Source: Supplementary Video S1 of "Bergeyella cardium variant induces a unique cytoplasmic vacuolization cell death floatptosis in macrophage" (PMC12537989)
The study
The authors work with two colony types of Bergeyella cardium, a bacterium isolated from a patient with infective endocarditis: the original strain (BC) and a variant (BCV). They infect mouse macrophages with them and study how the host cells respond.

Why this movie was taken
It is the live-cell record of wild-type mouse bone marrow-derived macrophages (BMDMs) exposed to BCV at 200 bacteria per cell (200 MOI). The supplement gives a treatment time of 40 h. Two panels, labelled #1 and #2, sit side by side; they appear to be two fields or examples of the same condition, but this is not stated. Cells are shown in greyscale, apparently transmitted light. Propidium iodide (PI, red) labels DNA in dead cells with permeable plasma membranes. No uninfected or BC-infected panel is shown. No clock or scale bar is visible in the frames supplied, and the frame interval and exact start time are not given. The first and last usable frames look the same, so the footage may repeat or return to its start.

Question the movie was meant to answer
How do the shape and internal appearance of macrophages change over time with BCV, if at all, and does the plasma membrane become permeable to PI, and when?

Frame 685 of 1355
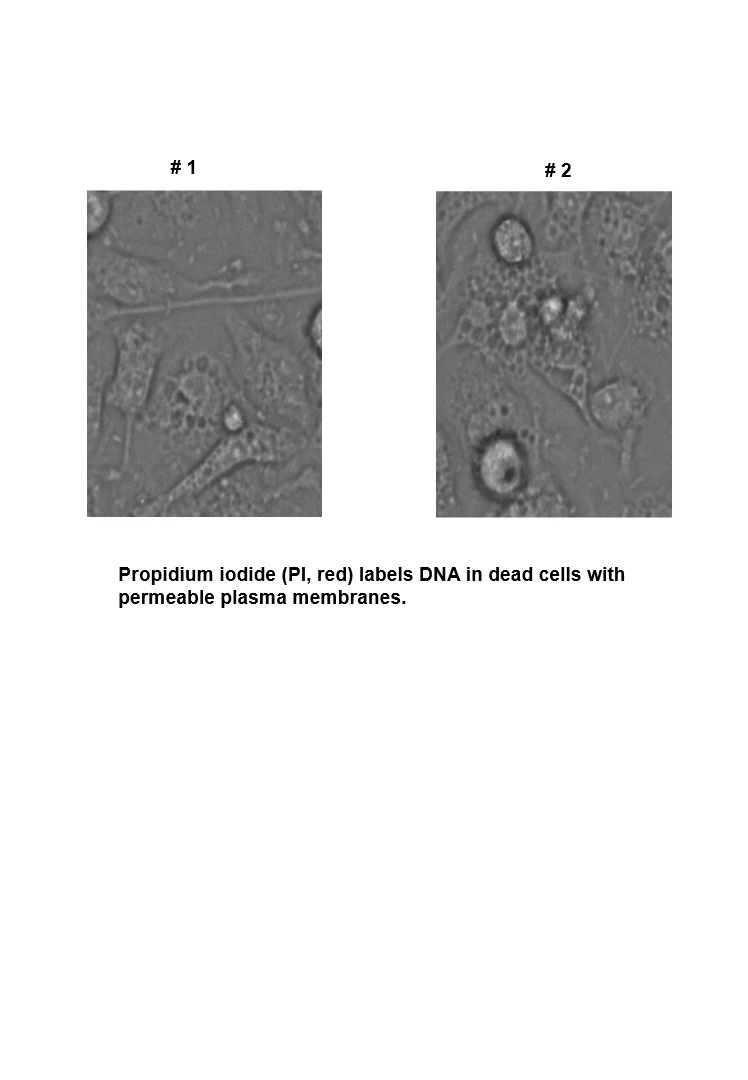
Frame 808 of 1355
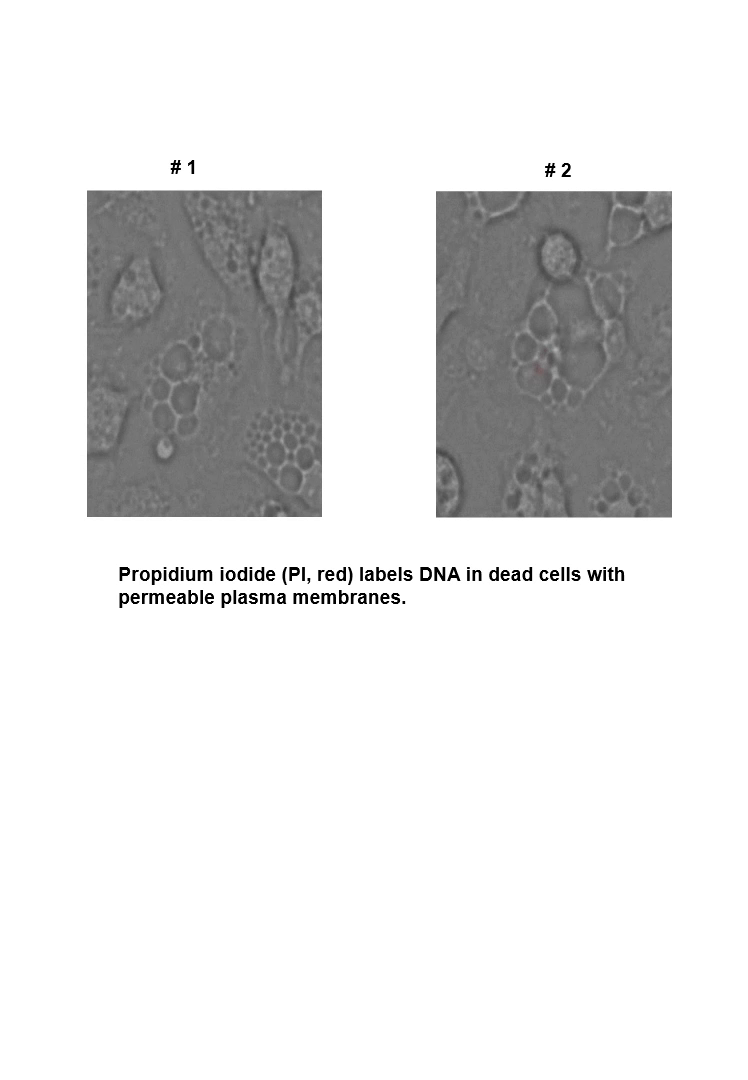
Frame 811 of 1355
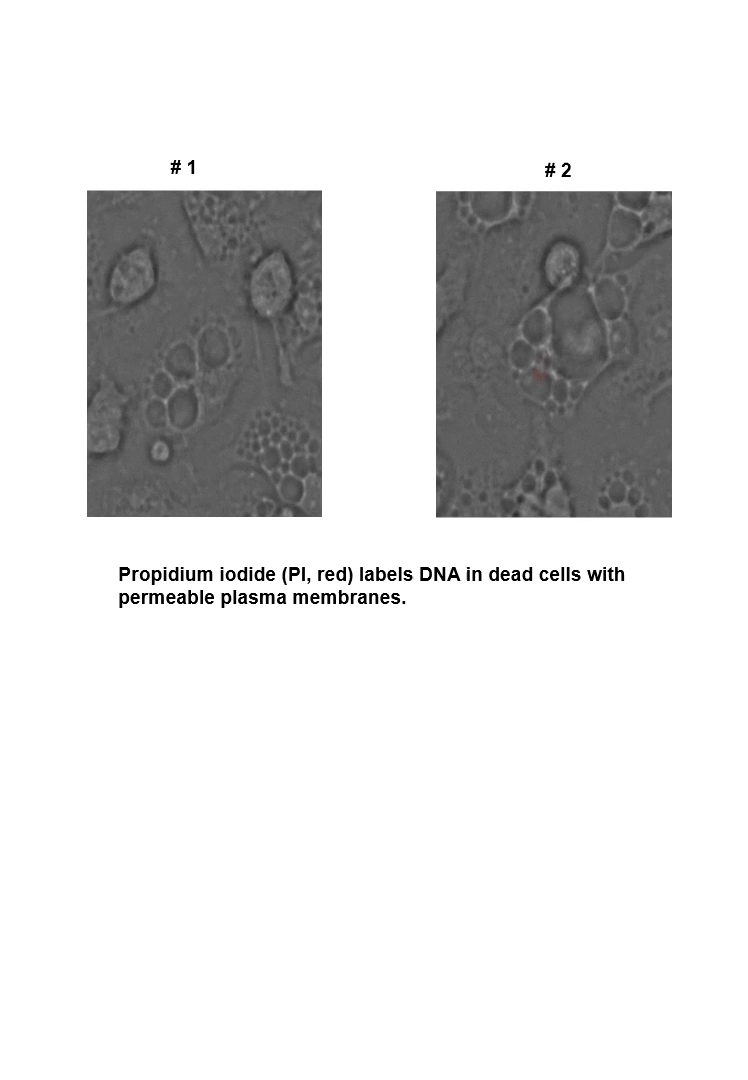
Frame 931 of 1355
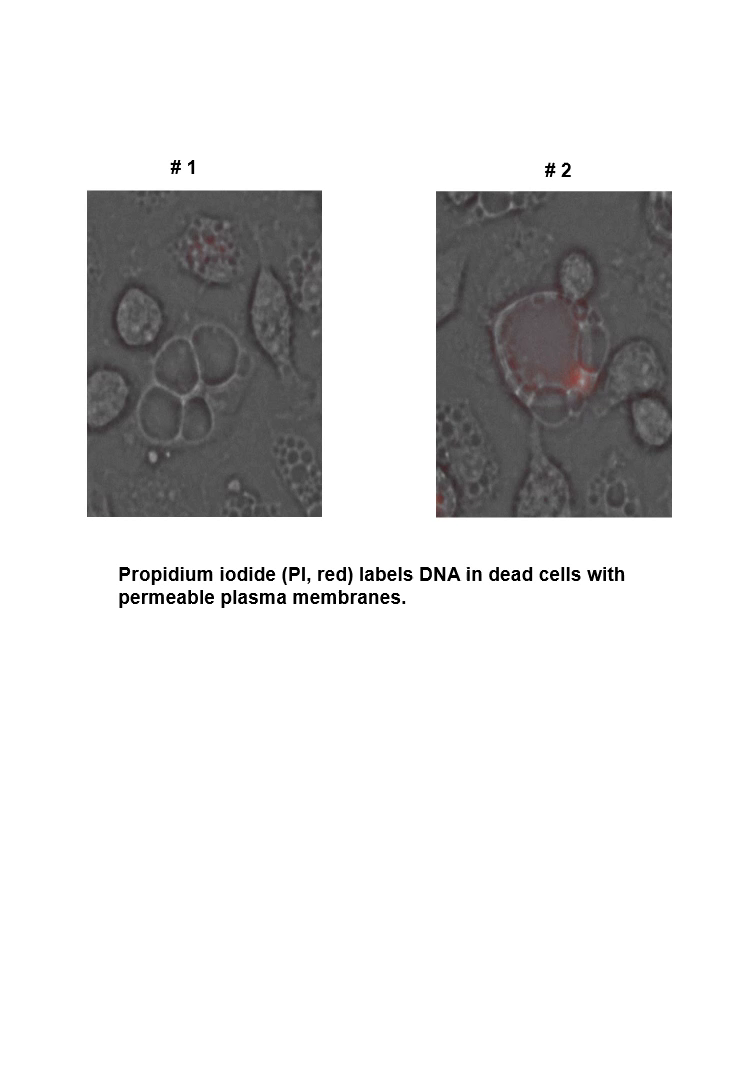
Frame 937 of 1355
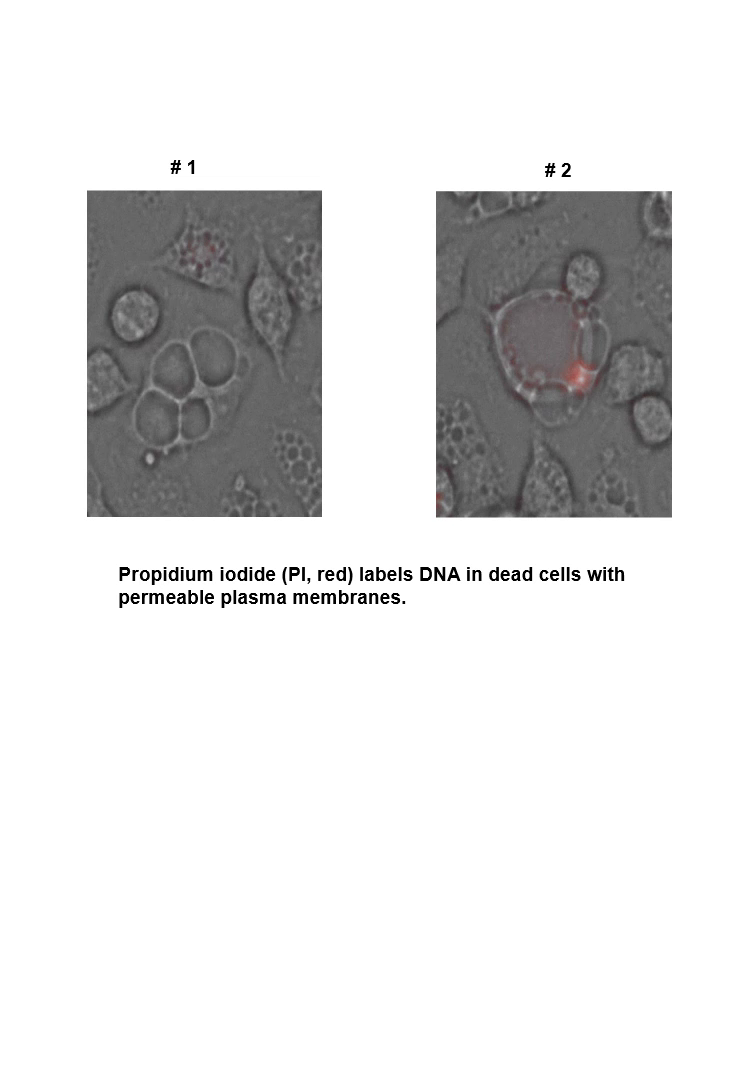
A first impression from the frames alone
One macrophage passes from a vacuole honeycomb to a giant vacuole, PI entry, collapse and a nuclear remnant. Seen: many small vacuoles (685) coarsen into a few (774-811) and then one dominant compartment (851-928). PI persists from about 880, the corpse shrinks to a compact body by 1117-1122, and a smooth PI-bright nucleus remains at 1315. No broad field of plasma-membrane blebs precedes PI entry in this cell. Knowledge: apoptosis usually shrinks and blebs a cell before late PI entry, and pyroptosis usually balloons the plasma membrane; catastrophic fusion of endosomal vacuoles before lysis resembles methuosis or another vacuolisation death. Inference: vacuolisation may be part of a distinct death programme rather than a bystander. One cell and no control limit this.

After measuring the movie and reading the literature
One giant-vacuole macrophage deflates and stains slowly
In one infected macrophage many bubbles merged into a giant bubble, a death dye built up slowly, and the cell deflated and ended as a smooth stained nucleus; the merging and the late dye are already reported by the paper's authors, and the order of the last steps was seen in only one cell.

What cannot be tested comes first: the file holds one death of a giant-vacuole cell, no control panel, no nuclear stain and a thresholded red display. Two giant-vacuole cells can be followed. Both fuse their vacuoles; one (panel #2) takes up dye and dies, the other (panel #1) is still unlabelled when its loop ends. Panel #1 is played twice and panel #2 is a still image until about 676, so neither gives a repeat.

The first reader's sequence is there with corrections. Small vacuoles merge into one dominant vacuole between 685 and 865. The cell later shrinks and leaves a smooth red disc. Red flickers at 808-832, vanishes, and recurs from 880 close to the threshold. It then climbs, median peak 23 to 127. The cell kept intact vacuoles for about nine estimated hours while weakly red, deflated mainly between 1060 and 1120, threw off a balloon and vesicles between 1207 and 1213, and became a flat ghost with a round saturated nucleus at 1282-1285. So blebs are absent before the first dim red, not before the final stage.

A count of the other nine PI-positive cells limits the reading. Four reach near-full brightness in one or two new images, including two with small vacuoles. Five stay dim and fluctuating. In one cell, granular red disappeared well before it died. Weak red is therefore not a reliable sign of membrane leak here, and slow staining cannot be assigned to giant-vacuole cells as a class. Dye or DNA held in endolysosomes, or display effects, remain open.

On mechanism, the movie shows order, not cause. The paper supplies the causal evidence: LAMP1/Rab7 vacuoles, block by amiloride, lower death without SLC9A9, and no rescue by caspase, necroptosis or ferroptosis inhibitors. It also argues that the death differs from methuosis. The reader's inference of a distinct vacuole death is the authors' own conclusion.

Fusion and late PI are stated in the text for this video, and vacuole growth is plotted in Fig. S3a. The live series in Fig. S10 shows fusion to 30 h without PI. I did not find the last steps described: deflation before the ghost stage, a vesicle burst and nuclear rounding. Published methuosis is described as swelling and rupture. With one cell, this is a lead only, and I score the finding as ordinary for this paper.

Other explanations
(a) Dim red is dye or DNA held in endolysosomes, not membrane leak (about 35%). For: granular red that vanishes in the upper panel #1 cell (250-382, gone 397-454); the 808-832 flicker; weak red in five other cells. Against: here the spot persists and climbs.
(b) Focus, display threshold or glare (about 20%). For: threefold fluctuation; lumen red 5.5 against 0.4 outside at 931, but 0 at 967. Against: the signal moves with the cell.
(c) Secondary apoptosis or GSDME lysis for the last step only (about 20%). For: vesicle burst at 1213; caspase-3 and GSDME cleavage in cultures. Against: cleaved caspase-3 in the non-vacuolated cell only (Fig. S5i); z-VAD does not prevent death.
(d) Methuosis: similar look. The authors argue against it; MOMIPP vacuoles in BMDMs are gone by 24 h with few PI+ cells.
(e) Phototoxicity or culture death: no control panel in the movie; uninfected cells rarely die in Fig. 2e and S4h.

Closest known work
Nearest: PMC12537989 (source, opened): same vacuole fusion and late PI in this very video; left as new is only the order of the last steps, n=1. PMC3118192 (opened): MIPP methuosis in glioblastoma; same fusion of Rab7/LAMP1 vacuoles, rounding, membrane rupture, caspase independence; differs in cell, trigger, macropinosome origin; no deflation before rupture in the passages read. PMC8261248 (opened, review): giant vacuoles, swelling, rupture; here the cell deflates before the ghost stage. PMC5342458 and PMC11171791: abstracts only.

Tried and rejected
Second playing of panel #1 as a repeat: rejected, same frames. Frame 880 as the moment of lysis: rejected, near threshold. 'Non-vacuolated cells stain at once, vacuolated cells slowly': narrowed after counting; two small-vacuole cells also jump in one image and two non-vacuolated or ghost cells stay dim. Jump in peak red at 1282: weak (120 to 131, near saturation); the change is in shape and saturated area. Pink lumen as dye in the vacuole: intermittent, left open. Lower-left cell of panel #2 as a second giant-vacuole death: rejected, only small vacuoles. Searches for slow PI uptake, PI puncta in live macrophages and vacuole collapse found nothing close.

